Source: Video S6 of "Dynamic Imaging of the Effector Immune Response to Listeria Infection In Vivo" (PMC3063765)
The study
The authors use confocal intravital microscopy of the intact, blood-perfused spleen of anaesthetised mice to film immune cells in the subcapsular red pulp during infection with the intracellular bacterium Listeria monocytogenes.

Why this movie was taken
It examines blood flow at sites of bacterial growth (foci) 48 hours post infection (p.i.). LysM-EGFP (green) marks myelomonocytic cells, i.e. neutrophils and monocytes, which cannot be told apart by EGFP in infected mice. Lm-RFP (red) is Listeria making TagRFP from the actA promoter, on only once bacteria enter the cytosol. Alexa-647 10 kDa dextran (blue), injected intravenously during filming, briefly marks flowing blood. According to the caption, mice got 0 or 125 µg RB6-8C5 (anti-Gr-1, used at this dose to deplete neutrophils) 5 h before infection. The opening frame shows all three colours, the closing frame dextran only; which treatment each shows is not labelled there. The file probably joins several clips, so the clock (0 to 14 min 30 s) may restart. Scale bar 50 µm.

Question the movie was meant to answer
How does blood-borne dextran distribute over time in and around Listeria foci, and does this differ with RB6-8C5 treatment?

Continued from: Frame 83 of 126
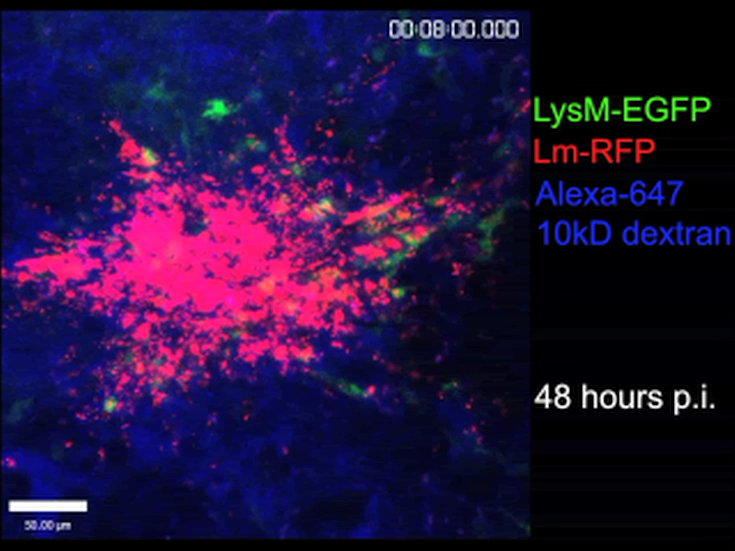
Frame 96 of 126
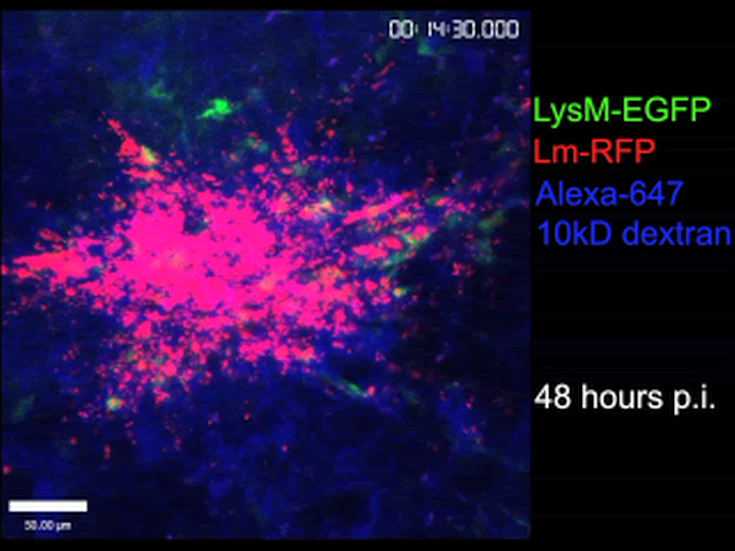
The *Listeria* focus keeps gaining dextran after the surrounding red pulp has begun to lose it. From 8:00 the signal across the Lm-RFP mass rises by about a quarter, levelling off near 11:00–12:00 and holding to 14:30. The far flank fills latest: dextran strengthens there among the Lm-RFP patches, and in a few gaps between them, right up to 14:30. The pulp above and on the opposite side peaks by about 8:30–10:00 and then dims, with cell-sized gaps standing out, as expected if plasma is losing tracer to renal clearance.

Such a late, gradual rise suggests seepage through leaky tissue with poor drainage more than brisk flow; trapping in damaged cells is a guess. Access is not uniform, since the pulp beyond this flank gains only a little tracer.

The Lm-RFP mass shows no net spread. The bright EGFP cell above the focus reshapes slightly without leaving its site, so it is probably alive and anchored, and still no swarm assembles.

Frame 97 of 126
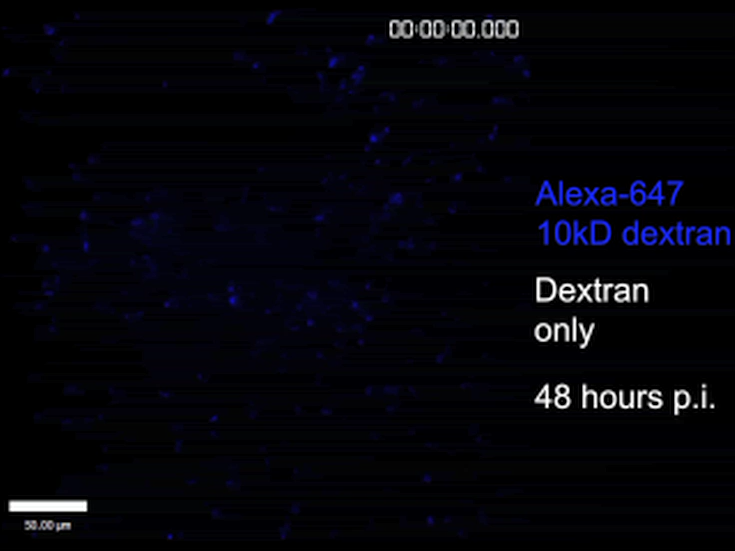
The clock's return to 0:00 and the single-channel label indicate a replay of the RB6-8C5-treated spleen before tracer arrived, so the drop in signal is not sudden clearance. The pulp is nearly black, with no filled sinuses or cords, so most of the diffuse signal at 14:30 was injected dextran remaining in plasma or tissue.

The large *Listeria* mass leaves at most a very faint haze here despite its intense Lm-RFP. Bleed-through from TagRFP is therefore small, which strengthens the earlier reading that the rise in the core was tracer, though out-of-focus light could still contribute.

Granules a few micrometres wide are scattered through the pulp and within the focus, as in the first mouse. They probably mark autofluorescent material in resident phagocytes, some perhaps surviving among infected cells, but debris from dead cells could look the same. The replay can now test how deeply plasma tracer enters the core without RFP masking it.

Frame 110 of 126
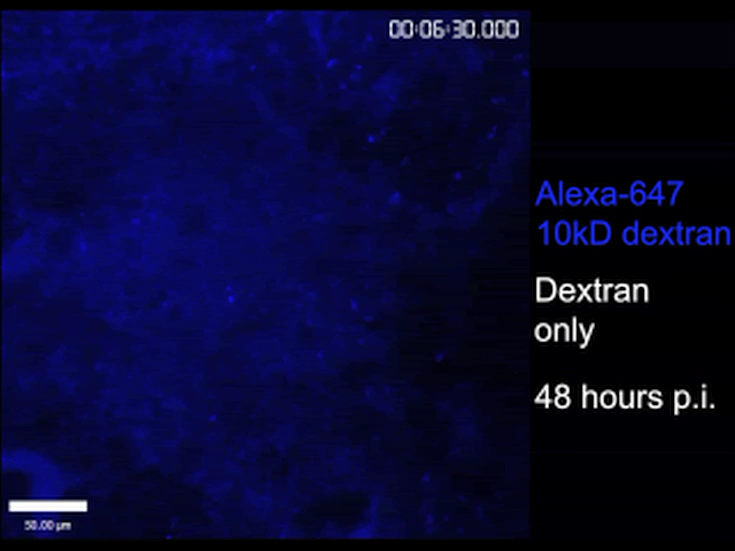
In the RB6-8C5-treated mouse, vessels carry plasma first and the tissue fills over minutes, now seen without Lm-RFP masking it. At 2:00 dextran outlines a few sharp channels at the edges of the field, while the area of the *Listeria* mass stays dark. A curved channel below the focus has faded by 4:00 and partly refills at 5:00. The channel to its side brightens and dims from one half-minute sample to the next, as expected if flow through it is intermittent. Between them, diffuse signal rises to 6:30, when that side channel barely stands out from the tissue.

The core area gains tracer along with the neighbouring pulp until about 5:30 and then edges ahead of it, with no dark island like the first focus. This strengthens the case for plasma access without a dense swarm. The gradual rise fits percolation through open cords or leakage from vessels, perhaps damaged ones; out-of-focus light may add some.

Filling remains uneven, with the far flank and pockets in the lower pulp staying poor. The slow pace across the field, unlike the first mouse, could reflect injection or circulation differences, so the two mice are not strictly comparable.

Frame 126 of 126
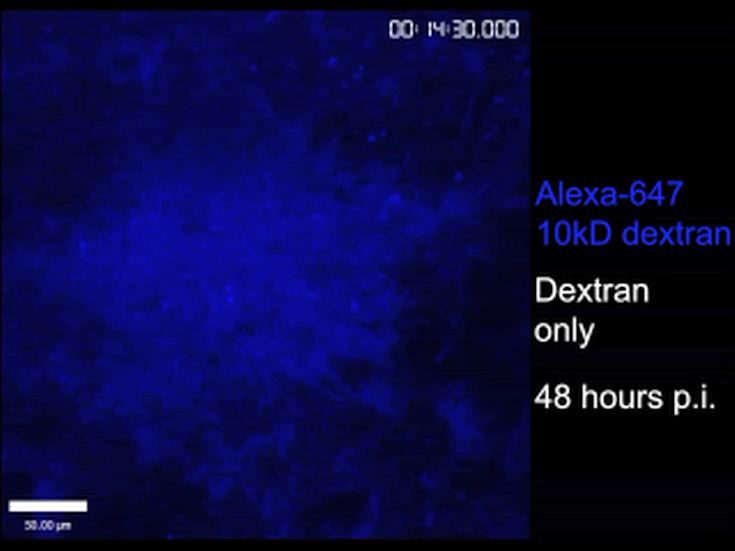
The RB6-8C5-treated focus not only admits tracer but keeps it, ending as the most dextran-rich tissue in view. From 6:30 to about 10:30–12:00, signal builds across an area some 200 µm wide that broadly matches the *Listeria* mass. It then stays near plateau to 14:30, nearly twice as bright as the upper pulp, which has dimmed along with the flickering channels at the field's edges. Stationary granules stay sharp, so focus drift is an unlikely cause.

A rise in tissue as vessels lose tracer suggests leakage into a poorly drained space. The core shows fewer cell-sized gaps than its ragged edge, so dextran may also be entering dying cells with broken membranes, but this is a guess.

The two foci differ clearly in pattern: the swarm-filled core held less tracer than its pulp and cleared with it, whereas this one ends richer than its pulp and retains dye. On the display, however, this plateau is only slightly brighter than the first core's brief peak, and the pulp here shows far less tracer. The contrast fits the idea that swarms sequester *Listeria* from blood, but it shows greater relative access, not faster flow, and heavier infection could contribute.

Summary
The splenic red pulp filters blood through open cords, and injected dextran reports which parts plasma reaches. In the first mouse, titled untreated, myelomonocytic cells form a dense, active swarm around small Lm-RFP patches. Plasma floods the nearby pulp between 2:30 and 3:00. By 4:00 most of the field has filled, leaving a tracer-poor band about 50–70 by 200 µm in the focus. The band's signal peaks with the pulp near 5:00 and then falls with it, staying at about two-fifths to half of the pulp's level from 9:00 to 14:30. A streak shows that some tracer enters, but no late filling follows.

After 125 µg RB6-8C5, few EGFP cells surround an Lm-RFP mass about 250 µm long, fitting depletion and less restrained growth. Tracer appears in sharp, intermittently bright channels by 2:00, then spreads diffusely. The focus overtakes the pulp after about 5:30, gains signal until about 10:30–12:00 and still holds it at 14:30, while the upper pulp dims. Neither bacterial area shows net spread within its sequence.

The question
The movie answers this partly. Dextran quickly fills the pulp around the swarm-rich focus but only partly enters its core (frames 40, 52 and 56). In the RB6-8C5-treated mouse, it enters the bacterial area slowly and is retained there (frames 110 and 126; infection and cells in frame 67). Tracer distribution therefore differs clearly between these two foci. That supports a swarm-associated barrier to plasma, as in liver, where *Listeria* foci filled with myelomonocytic cells also exclude 10 kDa dextran (PMC5958313). It does not prove that neutrophils cause it: one focus per treatment is shown, bacterial load differs greatly, and RB6-8C5 can also affect monocytes (PMC4220669). The treated pulp also shows far less tracer, and on the display the two cores reach similar peak levels, so the contrast is relative to each focus's own pulp. Slow accumulation could be leakage, so faster blood flow after treatment is not shown.

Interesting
1. Exclusion broadly follows EGFP density, but not exactly. EGFP-rich pulp above the core largely fills by 4:00, while the darkest tissue shifts from the swarm's body at 4:00 to its edge near the faint second Lm-RFP trace by 11:00. Clotting or local vessel damage may contribute. The mismatch is moderately certain, its cause unknown; labelling fibrin, platelets and endothelium would test it.

2. The RB6-8C5-treated focus retains dextran while nearby vessels and pulp lose it. Leaky vessels with poor drainage, or entry into dying cells, could explain this. Retention is fairly certain, its mechanism a guess. Comparing 10 kDa and 2 MDa dextrans, with a membrane-impermeant death dye and labelled red cells, would separate leakage, cell death and flow.

3. Lm-RFP streaks tens of micrometres long project from the treated focus, possibly infected elongated cells or spread along sinuses or stroma. Their shape is clear, their identity uncertain. Stromal and endothelial labels, plus ActA mutants with a constitutive reporter, could test this.

